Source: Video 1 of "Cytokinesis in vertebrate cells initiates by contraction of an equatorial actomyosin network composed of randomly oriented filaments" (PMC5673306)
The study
The authors use polarization microscopy, live imaging and laser cutting of the cortex to study how actin filaments are organised, and how tension is distributed, in the cortex of human cells during division.

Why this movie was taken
To view cortical actin in one optical plane at high resolution. An untreated hTERT-RPE-1 cell (immortalised human retinal pigment epithelial line) stably expressing LifeAct-mCherry (grey; labels actin filaments) is held in a confinement microchamber (pillars about 5 µm high), used to keep the cortex flat against the coverslip. It is imaged by total internal reflection fluorescence (TIRF), which shows mainly the cortex next to the coverslip. Chromosomes are not labelled; anaphase onset (time 0 s) was determined from phase contrast images of the same cell, not shown. Single panel. The printed clock runs from -90 s to 420 s; the interval is not stated, but the frame count suggests about 6 s. Scale bar 10 µm. No laser cutting is described for this movie.

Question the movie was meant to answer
How do the amount, arrangement and movement of actin filaments in the bottom cortex change, if at all, as the cell divides, and where and when?

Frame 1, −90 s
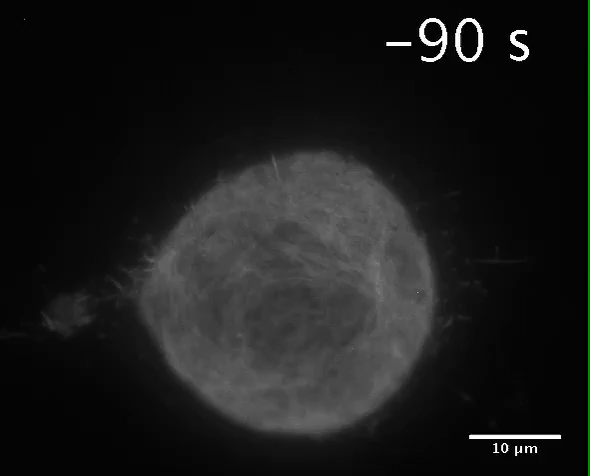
Just under the membrane, this RPE-1 cell maintains a thin cortex of crosslinked actin filaments, continually renewed by polymerisation and disassembly. Myosin II pulls on this network, creating tension. In dividing animal cells generally, RhoA signalling from the anaphase spindle activates formins and myosin II at the equator, and the resulting ring cleaves the cell. Filaments could gather there by local assembly, by flow from neighbouring cortex, or both, and could be aligned by contraction. Following LifeAct-mCherry in the flattened bottom cortex can help separate these possibilities, although LifeAct reports filament density and arrangement, not tension.

Ninety seconds before anaphase onset, the cell is still in mitosis, presumably metaphase. It has the round outline of mitotic rounding, about 31 µm across because confinement flattens it, and short actin-rich fibres outside its margin are probably retraction fibres left from its spread state. The cortex is a fine meshwork with a few bundles running in different directions, and no equatorial band or furrow is visible. Signal is weaker over a broad central area, which may mean sparser cortical actin; looser contact with the coverslip, or spindle and chromosomes excluding cytoplasmic probe, could also dim it. The division axis cannot yet be read from the actin.

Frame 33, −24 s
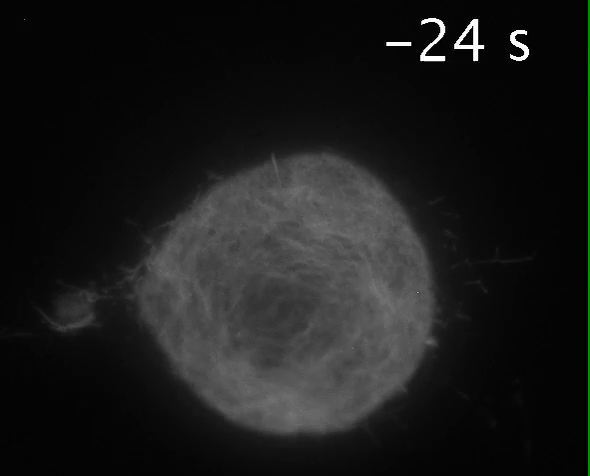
The cortex is remodelling its filament network continuously while the mitotic cell holds its shape. Over 66 s the outline barely moves, yet the bundles inside it do not last. Those near one side become more distinct, curving around the dim centre from about −66 to −48 s, and have lost definition by −24 s, while other fine strands appear elsewhere. Polymerisation, disassembly and myosin pulling probably all contribute; without tracking single filaments, turnover cannot be separated from sliding. By contrast, a straight fibre at the cell margin stays in place throughout, as expected of an actin bundle anchored to the substrate.

The dim central area has narrowed and strands now cross part of it, so exclusion of probe by a fixed spindle is unlikely to be its only cause; changing actin density or coverslip contact probably contributes. The curved bundles form no persistent band across the cell and no furrow has begun, so equatorial organisation is not yet evident before anaphase.

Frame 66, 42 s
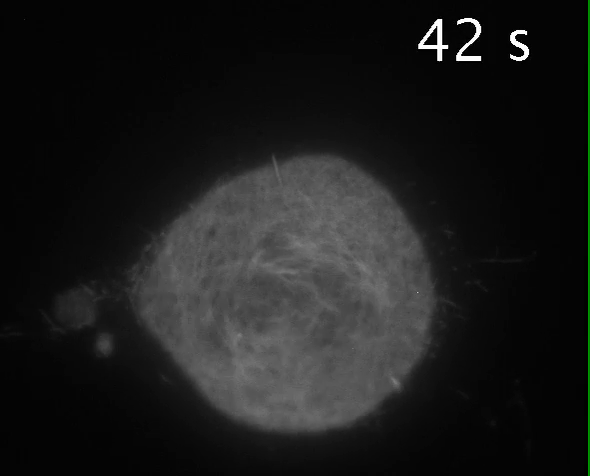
The cell passes anaphase onset without an immediate switch in cortical organisation: the bottom cortex keeps remodelling but builds no equatorial band, and the outline barely changes. From about −6 to 18 s, curved bundles more clearly border the dim centre, which keeps shrinking, to roughly a third of its −24 s area by 42 s. By 30 s, brighter strands extend across one side of it, and by 42 s these have partly lost definition while finer strands break up the remaining dim area. Local assembly, sliding of bordering bundles and closer contact with the coverslip could each contribute. Toward the margin, the network looks finer and more even.

This lag is plausible because, in other animal cells, falling Cdk1 activity must first allow Ect2 and centralspindlin to activate RhoA at the equator. The central strands could be an early step toward equatorial organisation, but similar bundles came and went before anaphase, so their persistence and alignment will be the test.

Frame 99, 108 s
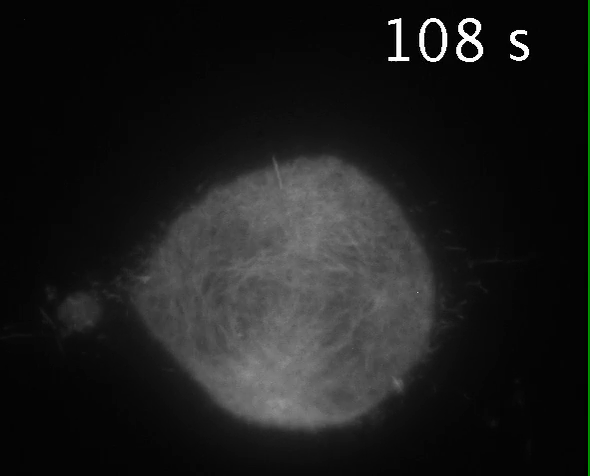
The cell now begins to break the cortex's symmetry, concentrating actin in a broad zone that probably marks the future equator. Filament signal rises first near one margin, faintly by 60 s and clearly by 72 s, then near the opposite margin by about 84 to 96 s. By 108 s the two enriched regions are roughly linked through the once-dim centre. The zone has gained about a quarter in signal while the cortex on either side stays nearly as bright as before, so the contrast comes from gain at the equator. The division axis therefore probably runs across this zone, between the two flanks.

The timing fits equatorial RhoA driving formin-dependent assembly and myosin II activity, though neither is labelled. Cortical texture on both sides drifts toward the zone, closing at about 0.4 to 0.7 µm per minute, against about 0.1 to 0.2 before anaphase. Flow this slow would bring in only about half a micrometre of cortex here, so local assembly probably adds most of the filaments; closer coverslip contact could also brighten the zone. Enrichment comes before alignment: strands in the zone first run mostly across it and have almost no net direction by 108 s, and no furrow has formed. The central strands at 30 to 42 s ran mostly across this zone, which weakens my suggestion that they were an early equatorial array.

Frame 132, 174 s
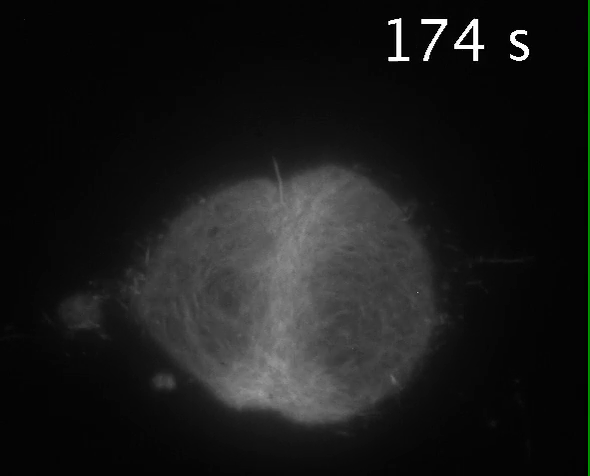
The cell condenses its loose equatorial zone into a contractile band, and the furrow starts to ingress. The central gap fills by about 126 to 138 s. Strands in the zone have no net direction at about 108 to 120 s, yet the equator is already shortening gently, as is the cortex on either side. By 150 s a narrow core of strands weakly favours the equator, and by 162 s both ends begin to indent, with clear notches by 174 s. This confirms the inferred division axis. The straight fibre, probably substrate-anchored, stays put as the margin retreats along it, so the edge is truly moving inward.

Enrichment came first; alignment and inward pull then developed together, so contraction did not wait for a well-aligned ring at this surface. That fits myosin II compressing and turning filaments already gathered there, as converging flow does in the C. elegans zygote (PMC5117871), although oriented formin assembly could also contribute. The band does not keep narrowing: it stays about 6.5 µm wide at mid-cell and still fans out near one margin. The flanks dim by about a fifth and keep curved bundles around two depleted areas, one in each future daughter. Their texture still drifts toward the band, slowing from about 0.7 to 0.3 µm per minute, so flow contributes, but it is slow enough that local assembly and loss probably act too. In human HeLa cells, formin DIAPH1 is switched off at the poles in anaphase (PMC8065111).

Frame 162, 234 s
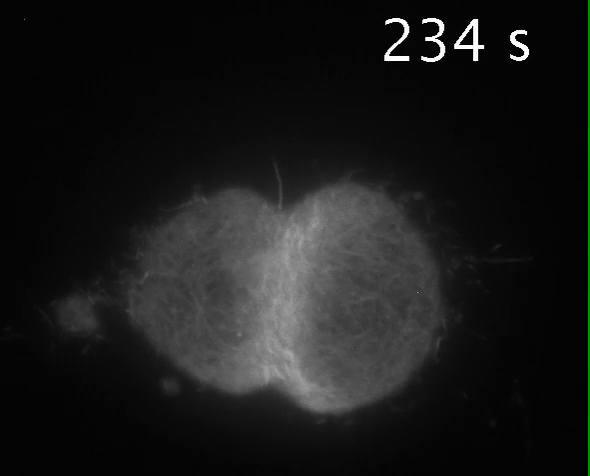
The contractile band is now shortening the equator, cutting it by about a quarter (roughly 25 to 19 µm) in 60 s as both ends ingress. Filaments in the broad fan near one margin draw together first: oblique strands sharpen by about 192 to 204 s and converge on the deepening notch by 222 to 234 s, still curving along one daughter's shoulder. At mid-cell the band stays about 6.5 to 7 µm wide but becomes brighter, with strands increasingly running along the equator by 222 to 234 s. Myosin II shortening would concentrate filaments this way; filament supply apparently keeps pace with disassembly.

The daughters round up, the whole cell lengthens by just over 1 µm, and fibres emerge outside their retreating shoulders. In one daughter the concentric bundles fade, while the other keeps a sparse network of winding strands, some pointing toward the equator. The drift of flank texture toward the band fades, from about 0.3 µm per minute to almost none, while the band goes on brightening. Flow along the division axis therefore probably adds little by now, leaving local assembly and shortening of the band itself as likelier sources.

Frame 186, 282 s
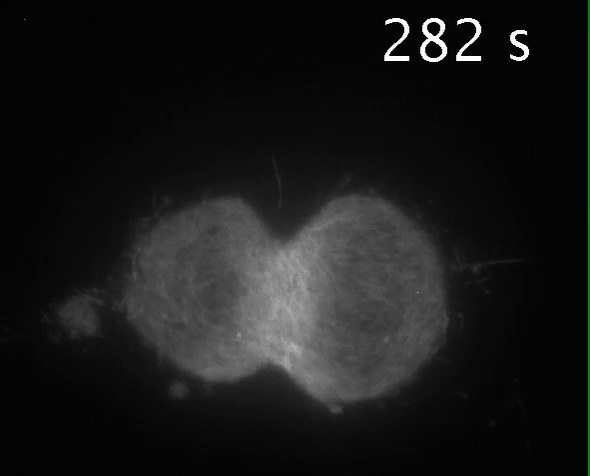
The contractile band keeps closing the cell, but it now widens as it shortens. The equator falls from about 19 to 13.5 µm in 48 s, about 0.12 µm per second and the fastest so far. One furrow advances about one and a half times as far as the other, so ingression is asymmetric. The straight fibre stays in place and is left outside the retreating margin, supporting substrate anchorage.

Filament alignment is strongest at about 246 to 258 s, when strands run along much of the equator. From about 258 s the band broadens, from roughly 6.5 to more than 8 µm by 282 s, without getting dimmer. Its strands look shorter and more interwoven, yet at mid-cell they keep a clear common direction, tilted about 15 degrees from the equator toward the larger daughter's shoulder. Alignment therefore builds during ingression and outlasts the broadening. Shortening the equator faster than filaments are lost could push the network sideways toward the daughters; newly recruited cortex could add to it.

The daughters narrow and the whole cell lengthens slightly, while the larger one's winding strands give way to a finer, more even mesh.

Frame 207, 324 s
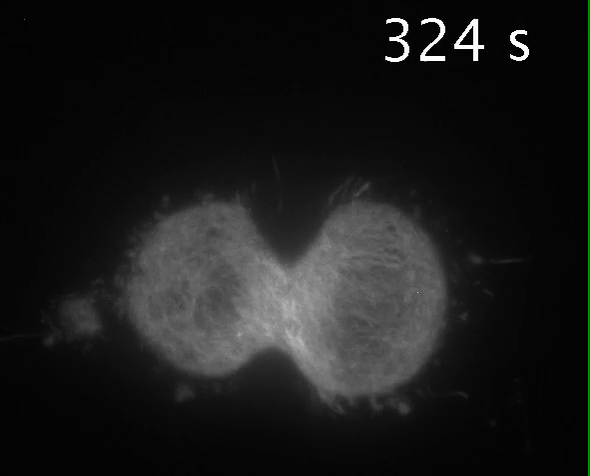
The contractile band keeps closing the cell but begins to slow, shrinking the equator from about 13.5 to 9.5 µm in 42 s, roughly three quarters of its previous speed. The faster furrow still leads, by a smaller margin. Filaments in the band keep a shared direction, but it turns from about 15 to 30 degrees off the equator, so they run increasingly obliquely toward the larger daughter's shoulder; the brightest strands cluster there, near the slower furrow. Unequal ingression shearing the neck could turn them. Actin contrast between band and daughters falls because the daughters' cortex brightens by about a quarter while the band stays constant. The daughters may be rebuilding cortex or receiving filaments that spread from the band, or pressing closer to the coverslip; constriction apparently does not require ever-greater enrichment at this surface.

In the larger daughter, coarse strands appear from about 300 s and sharpen by 324 s, running roughly along the division axis, across the band's direction. They may be cortex drawn toward the furrow or folded as the daughter narrows; direct flow remains unproven. The smaller daughter retains curved strands around a dim patch. Pole-to-pole length barely changes, so elongation has nearly paused. Retraction-like fibres become more conspicuous beside the shoulders, and by about 318 s small rounded protrusions, probably blebs, line the larger daughter's margin near the slower furrow.

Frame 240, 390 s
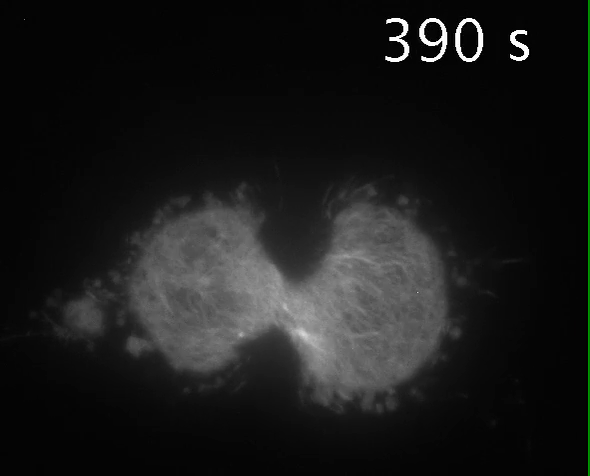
The contractile band keeps constricting the neck between the daughters, but at little more than half its preceding pace: the equator falls from about 9.5 to 6 µm in 66 s. Slower closure may reflect resistance from spindle microtubules and cytoplasm packed in the neck, or a changing contractile network; none of these is labelled.

Oblique strands beside the slower furrow gather by about 354 s into a compact bright focus on the larger daughter's side, which persists to 390 s. Strands through the neck keep a common direction but run about 40 degrees off the original equator, so actin is aligned obliquely and concentrated very locally instead of forming a uniform parallel ring. Closer coverslip contact could add to the signal.

The larger daughter's coarse strands sharpen and several now fan out from the neck, suggesting cortex pulled or folded toward it. The smaller daughter's dim patch partly fills in. Small rounded protrusions multiply around both daughters, especially on their outer and shoulder margins; they may be early respreading or blebs releasing pressure, a role proposed for polar blebs in dividing human cells (PMC8065111). Pole-to-pole length stays nearly unchanged, and the neck has not been severed.

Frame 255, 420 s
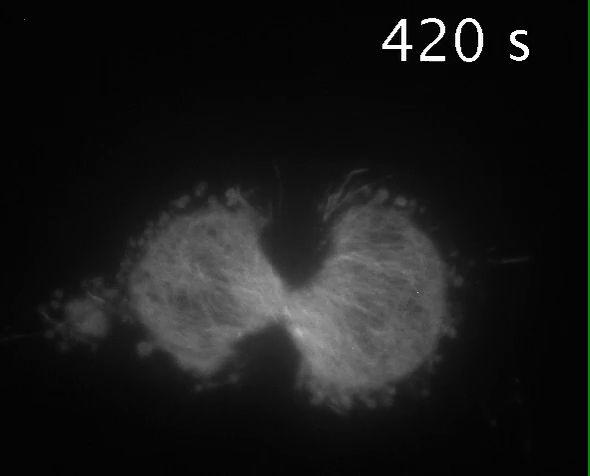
The contractile band narrows the neck only slightly, from about 6 to 5 µm in 30 s, so closure slows further and the daughters remain joined. The compact actin focus beside the slower furrow shrinks and dims from about 402 s, making it a transient concentration rather than a lasting anchor; disassembly, spreading, or lifting from the coverslip could remove it.

Actin strands now fan from the neck into both daughters. In the smaller one, fine oblique strands break up the remaining dim patch, which fits cortex rebuilding or being pulled toward the neck, though no flow is traced.

At the larger daughter's shoulder, a fibre becomes distinct from about 408 s and reaches outward by 420 s. This may be a growing filopodium-like protrusion or a retraction fibre gaining actin. With the marginal protrusions persisting, early respreading is plausible.

Overall, equatorial enrichment came first, and alignment then grew together with ingression. It was strongest midway through closure, and the neck's strands later turned oblique without losing their common direction.

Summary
The cell divides by breaking the symmetry of an actin cortex it constantly remodels, then shortening the enriched equator. From −90 to about 42 s, transient bundles come and go around a dim centre while the outline stays round, with no immediate switch at anaphase onset. Equatorial actin rises from about 60 to 72 s near one margin, then the other, forming a broad zone by 108 s, toward which cortex on both sides slowly drifts. By 150 s its core strands weakly favour the equator, and by 162 to 174 s both ends indent.

The equator shrinks from about 25 µm at 174 s to 19 at 234 s, 13.5 at 282 s, 9.5 at 324 s and 5 at 420 s. Closure is fastest between 234 and 282 s and then slows steadily. Alignment peaks at about 246 to 258 s; the band then broadens and its strands turn oblique. Late strands fan from the neck, margins sprout small protrusions, and the daughters remain joined. In other animal cells, RhoA drives this through formins and myosin II, none labelled here.

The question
The movie answers most of this. At 42 s the bottom cortex has no equatorial band; by 108 s actin is enriched across the equator, through gain there rather than loss beside it, and only later do the flanks dim. Strands in the zone have no net direction at about 108 to 120 s, favour the equator from about 150 s, and align best at 246 to 258 s. Alignment thus follows enrichment and grows during ingression. From 258 s the band broadens from about 6.5 to more than 8 µm while its strands keep a common direction that tilts away from the equator.

Movement is partly settled. Cortical texture on both sides closes on the equator at up to about 0.7 µm per minute around 90 to 126 s and almost stops after 198 s. This is too slow to supply the band alone, so local assembly probably contributes; closer coverslip contact cannot be excluded. The margins clearly move inward, past a fibre that stays put. One cell without measured tension limits generality.

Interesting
Contraction does not wait for alignment. The cell narrows gently from about 84 s, before strands at the equator share a direction, and alignment peaks only when the furrow is well advanced. Contraction may itself turn the filaments, or an aligned ring may exist first above the TIRF plane. I am confident of the order at this surface only; the early narrowing also affects cortex beside the equator, so it may be partly general. Polarization microscopy with labelled myosin II, with and without its inhibition, would test it.

The larger daughter forms coarse strands along the division axis from about 300 s, fanning from the neck by 390 to 420 s. They could be cortex stretched toward the furrow, or folds as the daughter narrows. The pattern is clear, its cause uncertain; speckle tracking, a membrane marker and laser cuts would separate these.

The two furrows ingress unequally, the leading one about one and a half times as far between 234 and 282 s, and the band's strands then tilt toward one daughter's shoulder. Local adhesion or uneven contractility could explain this. The asymmetry is clear but may be peculiar to this cell; repeating on micropatterns with labelled adhesions and myosin II would help.

